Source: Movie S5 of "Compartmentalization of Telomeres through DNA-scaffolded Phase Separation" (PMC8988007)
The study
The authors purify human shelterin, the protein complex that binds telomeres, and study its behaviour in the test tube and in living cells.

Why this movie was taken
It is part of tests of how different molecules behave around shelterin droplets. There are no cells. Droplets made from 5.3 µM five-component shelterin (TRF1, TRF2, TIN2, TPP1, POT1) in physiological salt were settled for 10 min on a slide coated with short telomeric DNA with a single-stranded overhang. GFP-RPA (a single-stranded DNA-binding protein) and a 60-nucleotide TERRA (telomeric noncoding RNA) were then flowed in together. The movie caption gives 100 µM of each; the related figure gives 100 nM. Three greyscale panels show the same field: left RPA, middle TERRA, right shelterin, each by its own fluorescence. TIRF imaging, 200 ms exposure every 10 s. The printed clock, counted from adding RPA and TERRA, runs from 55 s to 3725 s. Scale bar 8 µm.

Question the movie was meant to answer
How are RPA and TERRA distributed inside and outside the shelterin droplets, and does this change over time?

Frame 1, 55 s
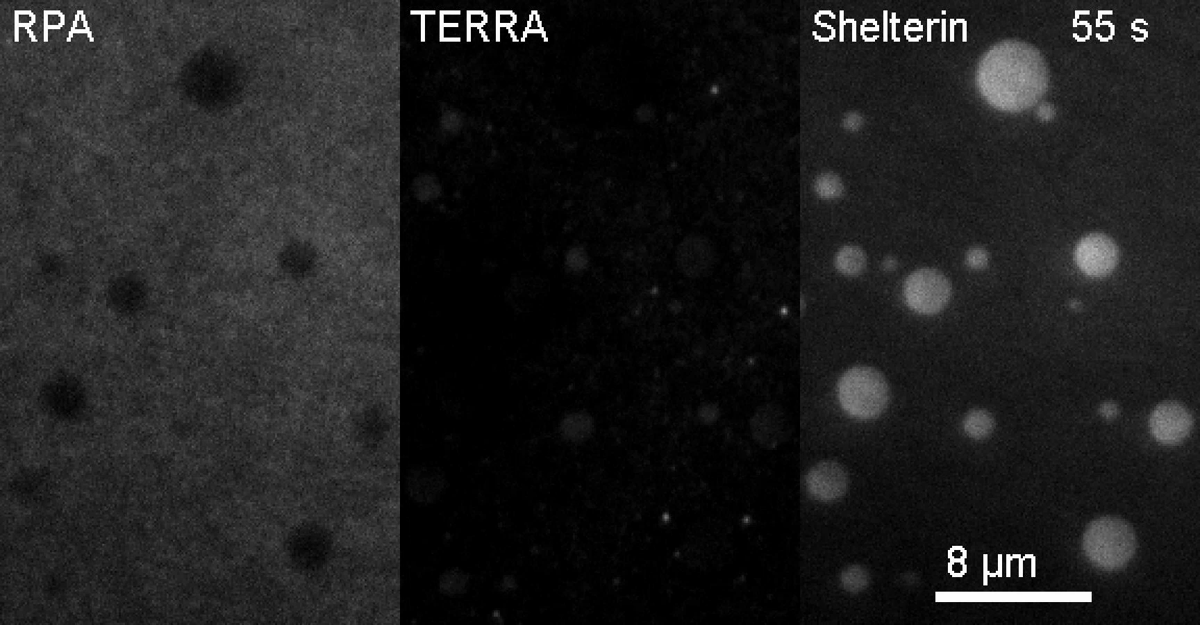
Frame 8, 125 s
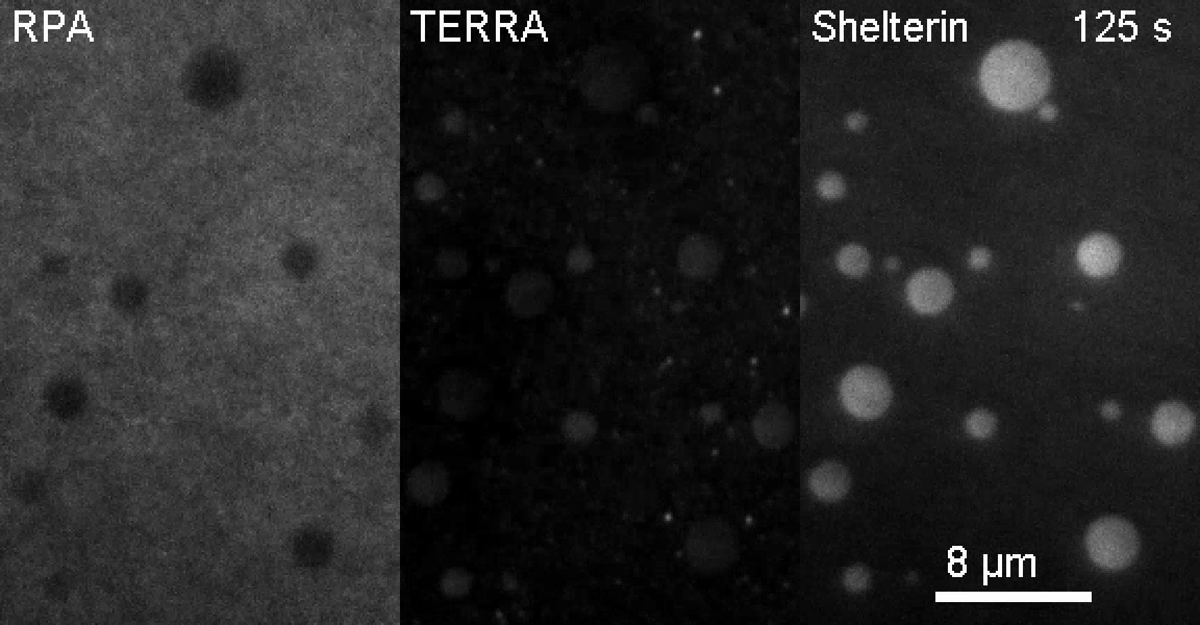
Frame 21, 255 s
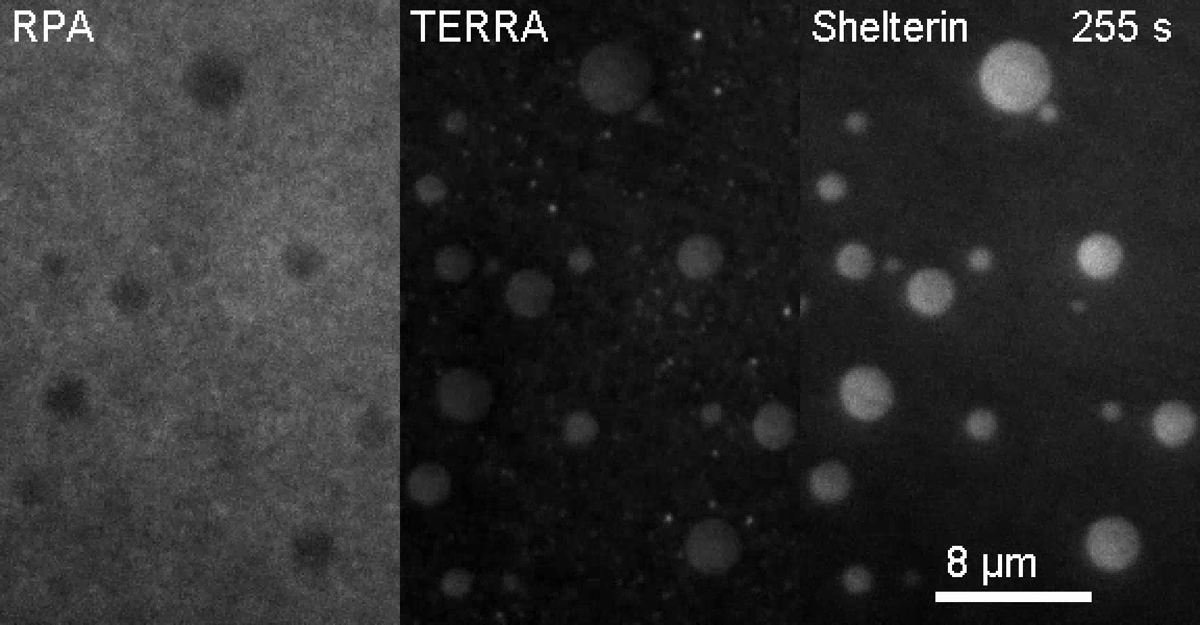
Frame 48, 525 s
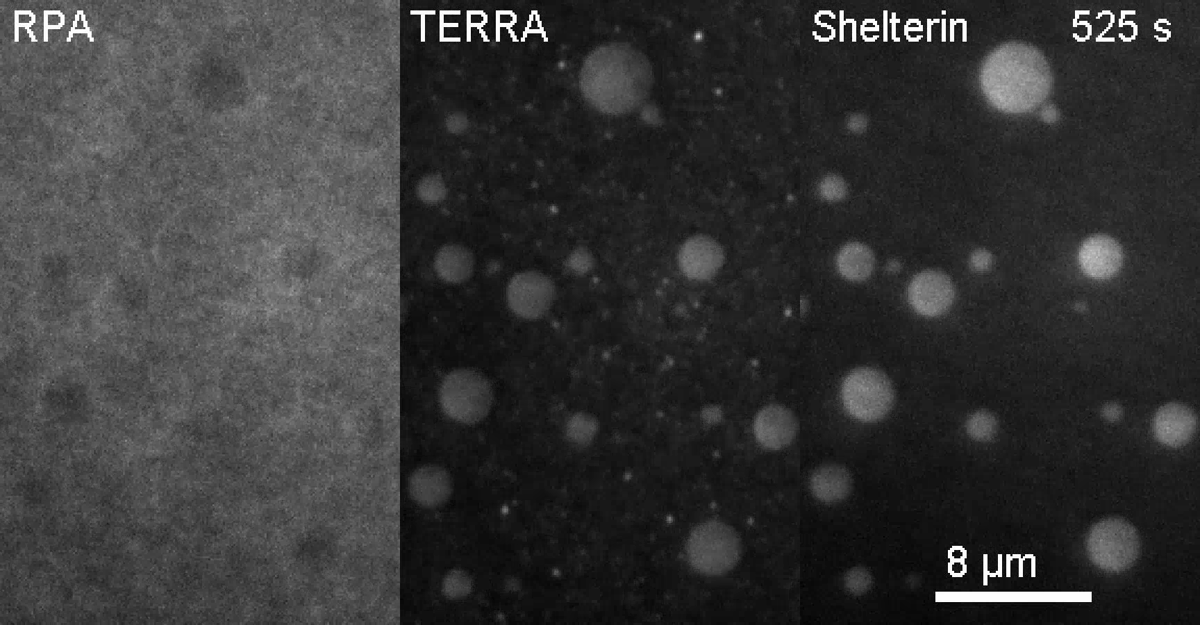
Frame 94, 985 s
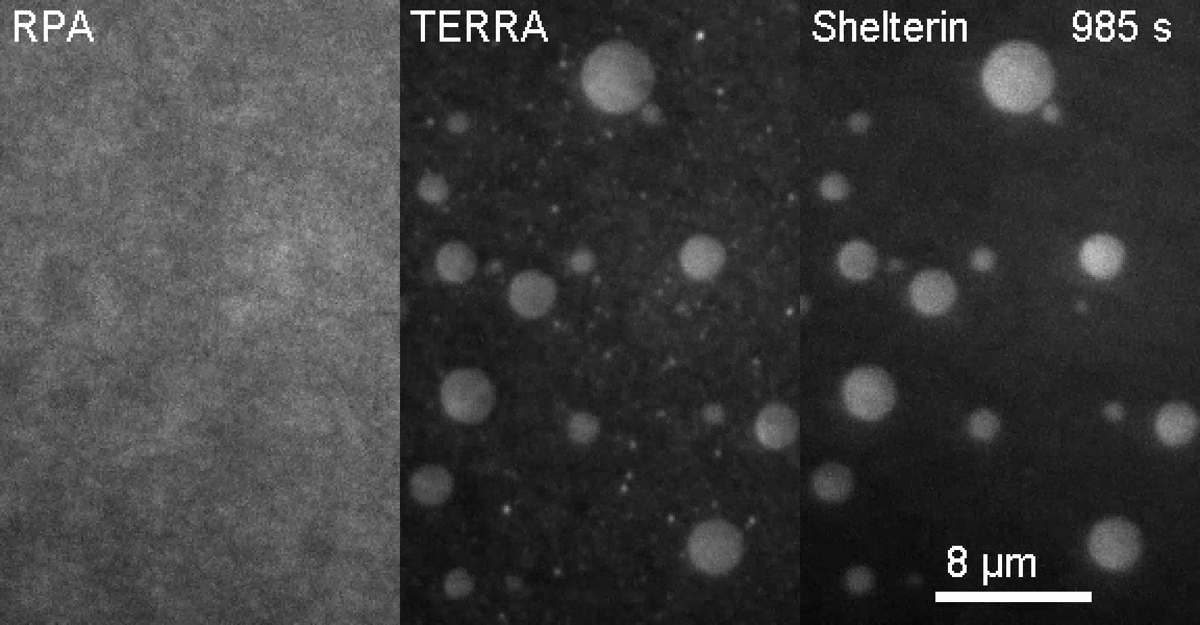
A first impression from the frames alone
RPA reverses from strong exclusion through parity to weak enrichment in an intact shelterin phase. Frames: the largest droplet starts as a clear RPA hole (0.44 of outside), is level near 1445 s and ends as a faint RPA disc (1.09), with several other large droplets 5-9% above outside. Shelterin size and spacing hardly change. A simple partition preference would not change sign, so early exclusion may be partly a slow-entry effect and not equilibrium. Inference: RPA may slowly reach single-stranded DNA in or under the droplets, or TERRA may loosen or recharge the phase. This matters for any claim that the condensate keeps RPA away from telomeres, because a snapshot in the first minutes and one after an hour give opposite answers.

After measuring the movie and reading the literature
RPA slowly fills shelterin droplets to near parity
A DNA-repair protein that at first looks shut out of telomere-protein droplets fills in to about the outside level over roughly twenty minutes, as the source paper already shows; whether it truly ends slightly enriched is not settled.

The test that would decide the strongest wording is missing: nothing here shows the droplets with GFP, shelterin dye or TERRA alone in this RPA channel, and no confocal section separates droplet from slide. So the reversal from exclusion to parity is seen; enrichment is only suggested and its cause untested.

At the start RPA is reduced at 14 of 14 droplets measured, strongly in the large ones. Over about twenty minutes the holes fill. At the end 12 of 14 droplets read above outside, but only 8 of 14 exceed size-matched random discs, and only 5 of 14 show exclusion, growth after parity and a late level past the null. Two of the 14 end at or below parity and one falls late. The largest droplet, which drew the first reader's eye, is the clearest case: 0.47, 1.00, 1.12. Growth after parity passes the null in 8 of 14. TERRA leakage does not explain that growth, because TERRA contrast falls while RPA rises in 4 of 4 droplets compared. Constant shelterin leakage could still lift the level: excess correlates with shelterin contrast at 0.77, and the early hole was not dark enough to exclude it.

The idea that early exclusion is slow entry is supported and is the paper's own. Fig 7C, RPA without TERRA, goes from about 0.7 through 1 near 10 min to about 1.1, so TERRA is not required. GFP alone reaches about 1.15, so a small excess need not mean binding to single-stranded DNA. Fig 7D, however, gives RPA about 1.0, so the paper itself is not uniform on the excess. The text reports slower entry than GFP and proposes a diffusion barrier. The S7 images were not available; only the legends were read.

I had proposed that entry is limited by the droplet surface because lag grew with radius. That does not survive: if the faint signal in early holes is haze, the relation disappears. I withdraw it.

What remains is a real filling of droplets, already reported, plus a few-percent late rise in some droplets of one display-scaled field. The nearest paper is the source itself; related work covers client size and stickiness and exchange times. Interest is low. A useful follow-up is confocal uptake of RPA, GFP and a non-binding RPA mutant, with single-label controls.

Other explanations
1. Constant shelterin dye leakage creating the level above 1. For: late excess correlates with shelterin contrast, 0.77; the 23 counts inside the largest droplet at frame 1 leave room for a leak as large as the late 15-count excess. Against: shelterin contrast rises only slightly, so it does not explain the growth after parity (8 of 14). 25-30% as cause of the excess; it would not explain the filling.
2. TERRA leakage. For: correlation 0.73 across droplets. Against: after 1445 s TERRA contrast falls 84.5 to 80.6 while RPA rises +2.2 to +16.0 in the largest droplet, same direction in B, D, G (4 of 4). 5-10%.
3. RPA binding overhang DNA under droplets. For: outside RPA rises for an hour and fine texture stabilises (0.70-0.79 among the last three blocks), although fixed illumination would too. Against: GFP shows a similar excess. Untested; 20-25%.
4. TERRA loosens the phase. Not required, since Fig 7C reverses without it; under 10% as cause. A change in rate is open.
5. Illumination patches. Can set single-droplet levels (null SD 3.5%); under 5% for the shared growth.
6. Haze or slide signal filling the hole. Can bring the ratio towards 1, not above it; may contribute, 20%.

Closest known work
Nearest: PMC8988007 (source, opened): same reversal from exclusion to parity, plotted to about 1.1 with RPA alone. Left as new: only the unexplained few-percent growth after parity with TERRA present, in 8 of 14 droplets.
PMC11997106 (opened): client entry depends on size and stickiness, with kinetic trapping and minutes-versus-24 h differences; no telomere proteins.
PMC11424094 (opened): theory of exchange times, linear in radius if the surface limits; no RPA or shelterin.
PMC10113159 (opened): RPA forms its own ssDNA-stimulated condensates and links to telomere clustering; RPA not added to shelterin droplets in passages read.

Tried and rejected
Size scaling of RPA entry: without haze correction the lag rises with radius (Spearman 0.90, n = 10; 0.93, n = 11), exponent 0.79 to 1.60 depending on droplets and region used. Assuming the early signal in the hole is haze, it vanishes: slopes 0.02 and 0.33, both intervals include zero, Spearman -0.17 and 0.18. Rejected as unsupported. The hole stays graded and dark-centred, so internal diffusion is not excluded.
Also: Movie S4 as control (no RPA); TERRA leakage as the late gain; simple exponential fits, poor because outside RPA rises; S7 images.

